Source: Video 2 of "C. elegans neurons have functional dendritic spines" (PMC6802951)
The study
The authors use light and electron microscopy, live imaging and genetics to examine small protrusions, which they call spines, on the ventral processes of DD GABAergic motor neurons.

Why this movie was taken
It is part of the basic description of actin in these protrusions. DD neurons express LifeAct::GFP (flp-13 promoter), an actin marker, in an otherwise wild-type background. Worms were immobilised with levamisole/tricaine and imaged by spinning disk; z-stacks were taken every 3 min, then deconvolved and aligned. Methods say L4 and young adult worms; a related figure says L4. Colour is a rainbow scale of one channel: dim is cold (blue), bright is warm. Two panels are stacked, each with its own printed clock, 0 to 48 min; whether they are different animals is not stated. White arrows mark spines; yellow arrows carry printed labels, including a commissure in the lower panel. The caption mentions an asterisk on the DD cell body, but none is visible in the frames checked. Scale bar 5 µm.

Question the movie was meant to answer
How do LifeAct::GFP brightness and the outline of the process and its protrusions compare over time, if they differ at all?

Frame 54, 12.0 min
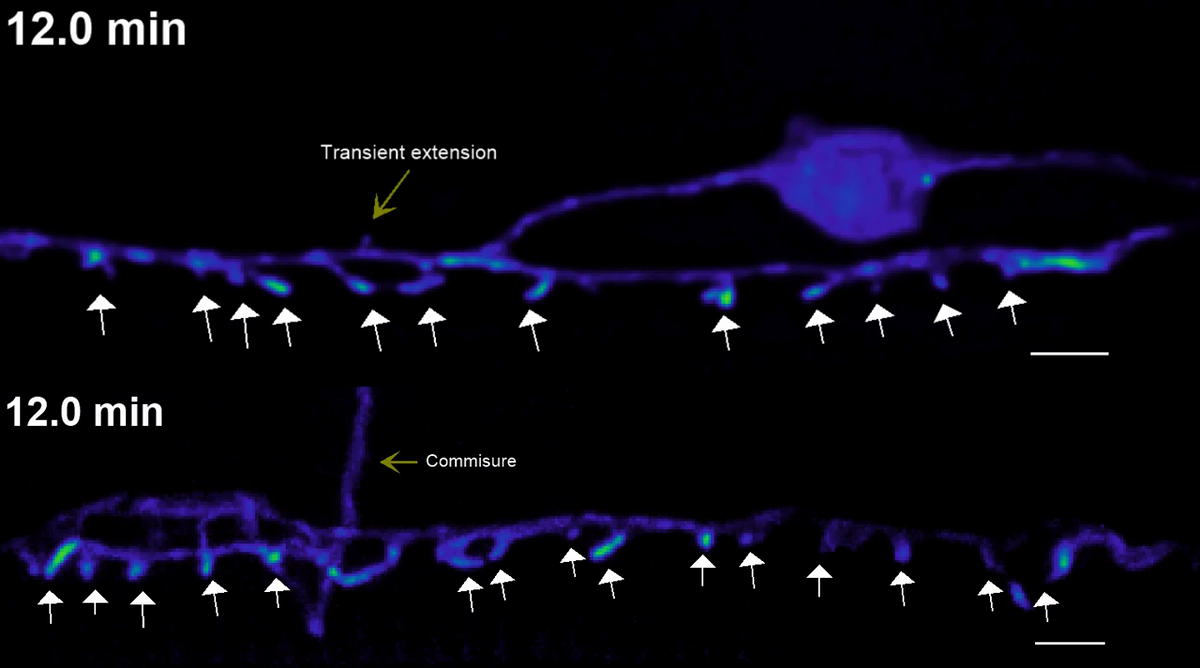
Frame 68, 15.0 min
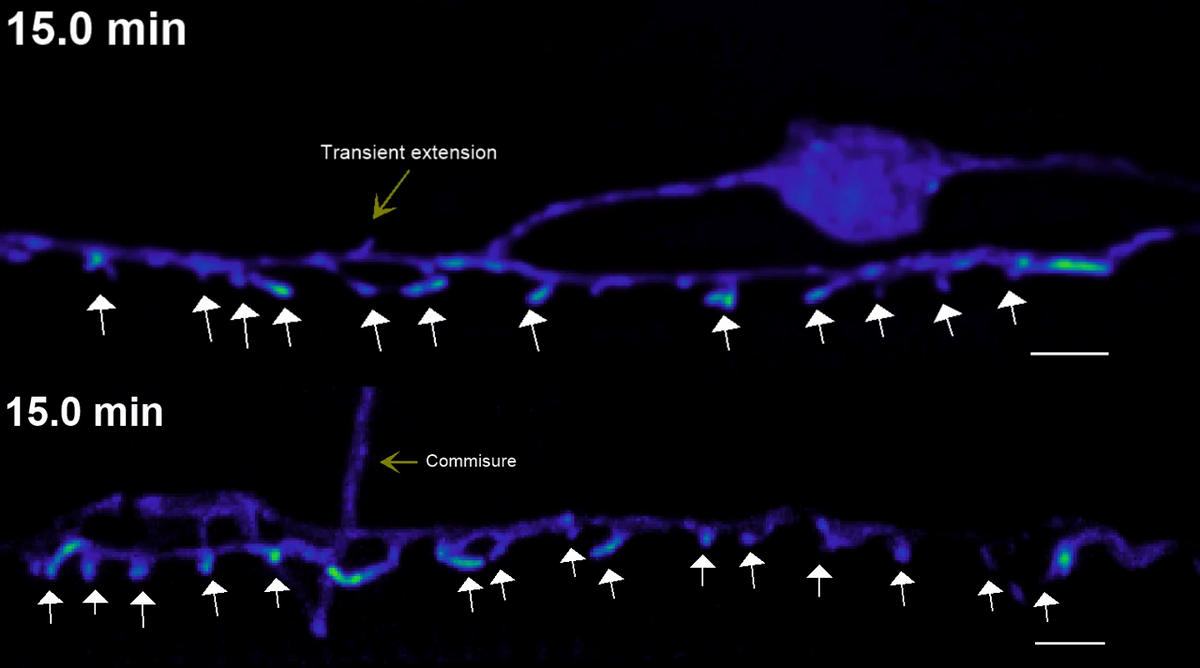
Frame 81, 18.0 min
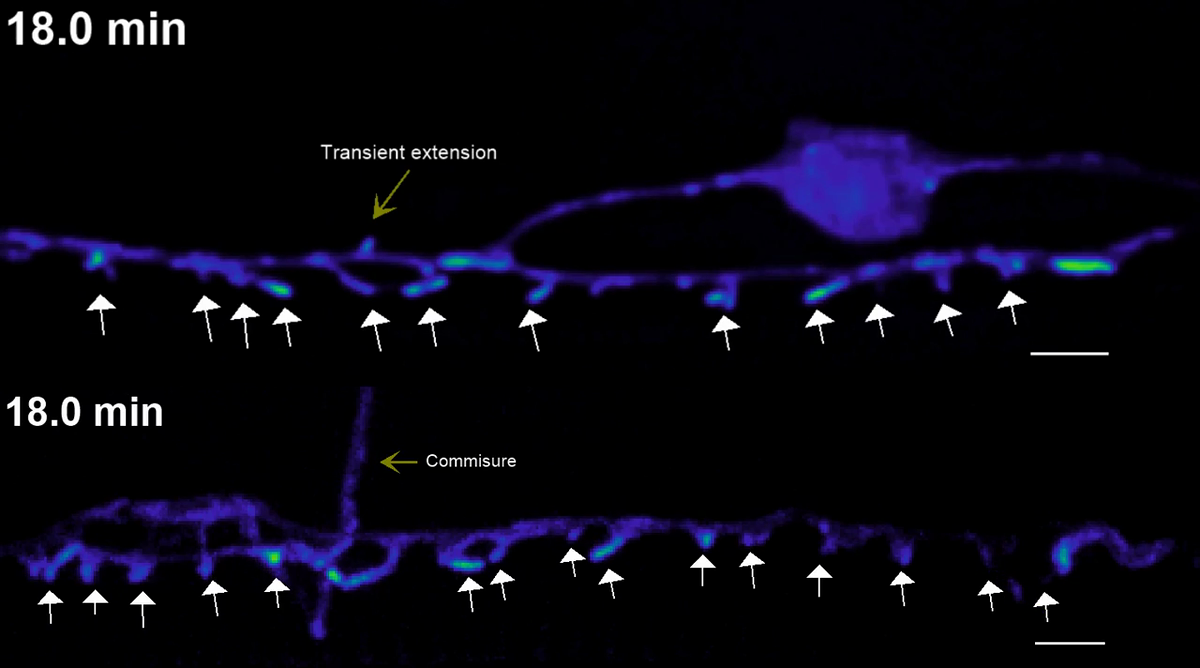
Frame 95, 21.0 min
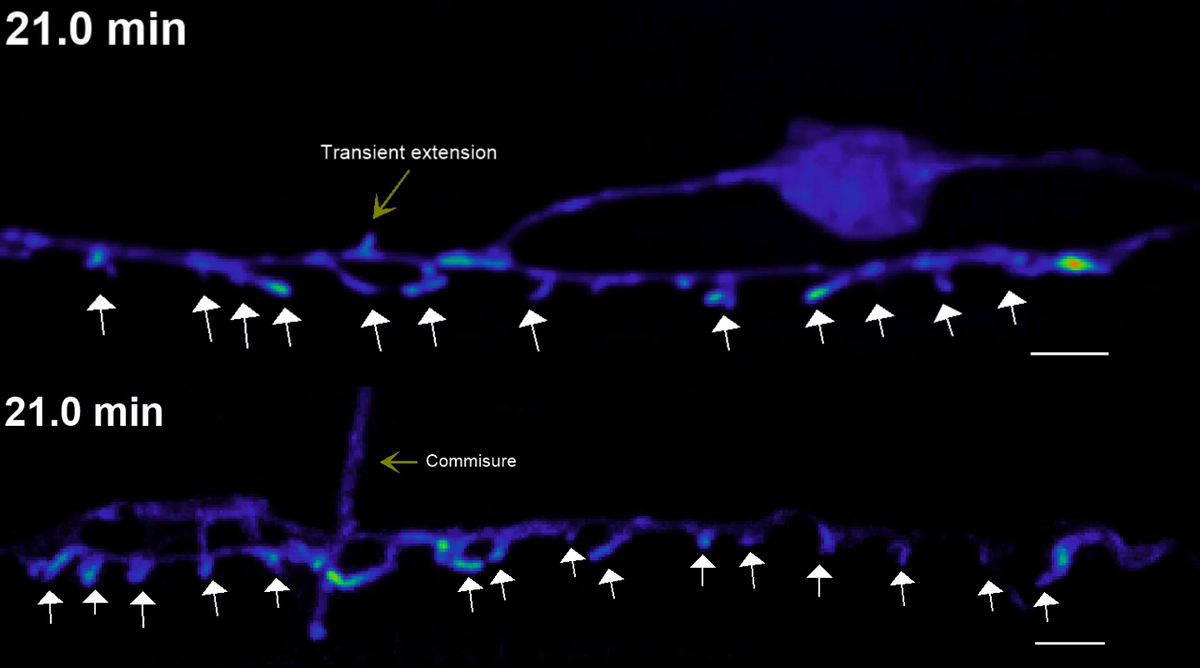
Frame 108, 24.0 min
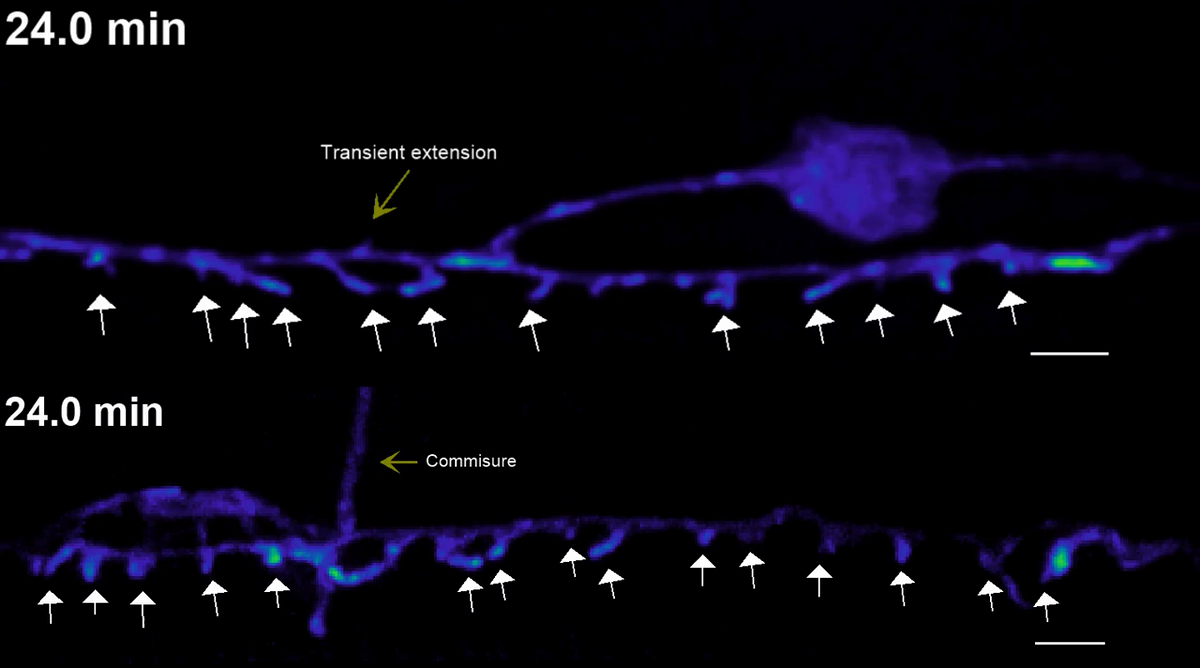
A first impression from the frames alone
One shaft site extends twice, and actin loading comes just before collapse rather than stabilisation. Seen: a faint nub gives rise to a thin, LifeAct-poor projection at 12 min. It gains actin at 18 min and at its base at 21 min, then collapses to a bump by 24 min. The bump persists and projects again at 45 min before shrinking at 48 min. Inference: the site keeps some memory, such as a nucleator, adhesion or scaffold. The late actin load could be contractile or a retrograde pile-up that precedes withdrawal, instead of a stabilising bundle. Two episodes at one site cannot exclude chance or tilting of a persistent thin filopodium.

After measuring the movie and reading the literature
A nerve-cell twig extends, shrinks, leaves a stub
At one spot on one living worm motor neuron, a small finger grew for about ten minutes, was brightest in an actin marker when it was longest, shrank within three minutes to a lasting stub, and later lengthened weakly once more without the same bright signal.

Motor-neuron processes send out thin exploratory fingers that usually withdraw. The question is whether one finger in Video 2 was reborn at a remembered site, and whether an actin load announces its collapse. The evidence is one site in one neuron with two extensions. There is no volume channel in the cell and no interval below 3 min, so cause and mechanism are untested.

The first extension is real. From 12 to 21 min the finger lengthens from about 22 to 27 px (roughly 1.75 µm), then falls to 17 px by 24 min. The peak at 21 min holds at all six thresholds, and nothing similar happens elsewhere along the scanned dorsal edge. The rest of the neuron shows no matching change of shape. Its LifeAct index doubles between 12 and 18-21 min while nearby shaft stays flat.

The ordering claimed by the first reader is weaker. The finger is brightest when longest and still lengthening, and base and tip brighten together. The base does brighten before the collapse, but a peak followed by a fall is what any short-lived protrusion gives. The second extension, at 45 min, is small (16 to 22 to 16 px) and shrinks without a comparable load: one of two. I then tested the rule at 12 spine windows in the same neuron. None of 16 brightness peaks was followed by a >25% loss of area, and 2 of 16 by >10%, against 11 and 42 of 192 over all steps. Spines are not filopodia, so this is a limited test, but it does not favour the rule.

Site memory is more than the pixels require. A faint spike is visible before 12 min, and a stub stays from 24 to 42 min. The second extension grows from something still there.

Video 3, with cytosolic mCherry, seemed to support recurrence at two places. In one, lengthening coincides with lengthening at unrelated sites; in the other, with the largest change of pose. Neither is a clean repeat. The mCherry finger also brightens at its fullest step, so volume may contribute to brightness.

The paper reports transient shaft extensions in 11 of 25 movies, citing this one, and plots spine fluctuation. I found no brightness history or re-extension in what I read or viewed. Worm PVD swellings give rise to filopodia, and LifeAct was not higher during PVD retraction.

Conclusion: an ordinary transient filopodium with a lasting stub and a weak second extension; the pre-collapse actin idea is not supported.

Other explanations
1. Contractile or retrograde actin load causes withdrawal (first reader). For: base index 250-273 at 18-21 min, then collapse. Against: base and tip brighten together while length rises; 1 of 2 episodes only; 0 of 16 spine peaks followed by >25% loss; LifeAct not higher in retracting PVD dendrites (PMC6605669). About 0.07.
2. Tilt or focus change of a constant finger. For: dim spike at 0-9 min; pose changes in Video 3 do make synchronous apparent extensions. Against: no matching jump or other dorsal event in episode 1, z-stacks, brightness doubles in index. About 0.1 for episode 1; about 0.3 for episode 2 (4-6 px).
3. Thickness rather than F-actin. For: the mCherry finger in Video 3 also brightens at its fullest step (peak index 174 to 200). Against: nothing in the same cell. Overlaps the best explanation; cannot be excluded.
4. Site memory (nucleator, adhesion, scaffold) beyond a visible stub. For: same place within a few px. Against: stub never vanished; 2 extensions at 1 site; chance not testable; 0 of 2 clean repeats. About 0.07.

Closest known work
NEAREST: PMC6802951 (source, opened): the same extension, reported as a transient class in 11 of 25 movies. Left as new: only the brightness-length timing and the stub's weak second extension, at 1 site.
PMC8290545 (opened, passages): C. elegans PVD; local swellings give rise to filopodia, growth in bursts and pauses, retraction if not stabilised. Same: a local bump precedes a thin finger. Differs: another neuron, developing branches.
PMC6605669 (opened, passages): PVD LifeAct imaging; actin assembly and non-muscle myosin proposed to drive retraction, but no LifeAct increase measured in retracting against growing branches. Nearest test of the load idea.
PMC6168249 (opened, passages): fly dendrites; 83% of new branches have a prior actin blob; blobs accompany both retracting and extending dendrites.
PMC12516318 (opened, passages): fly; Spire stays at the initiation site through outgrowth, stabilisation or retraction. No second extension in what I read.
PMC4381785 (opened, passages): mammalian dendritic filopodia; actin patch precedes 89%.
PMC9998662 (opened, passages): mammalian dendritic filopodia; EVL at tips before protrusion.

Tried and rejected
Drift or pose by registration and overlap: no jump in episode 1. Threshold artefact: 21 min peak survives; the 12 min onset partly depends on threshold because a dim spike precedes it. Other dorsal events: none >6 px; late blue patches are shaft dimming below threshold. Load-before-loss in spines: not found, 0 of 16. Video 3 recurrence: rejected as support because of synchronous changes. The Video 3 lower clock stops at 30.1 min and images then repeat, so steps 11-14 were not counted there. The base-to-shaft ratio of 2.03 at 48 min mostly reflects shaft dimming (mean 95). Recurrence against chance was not testable with one site.

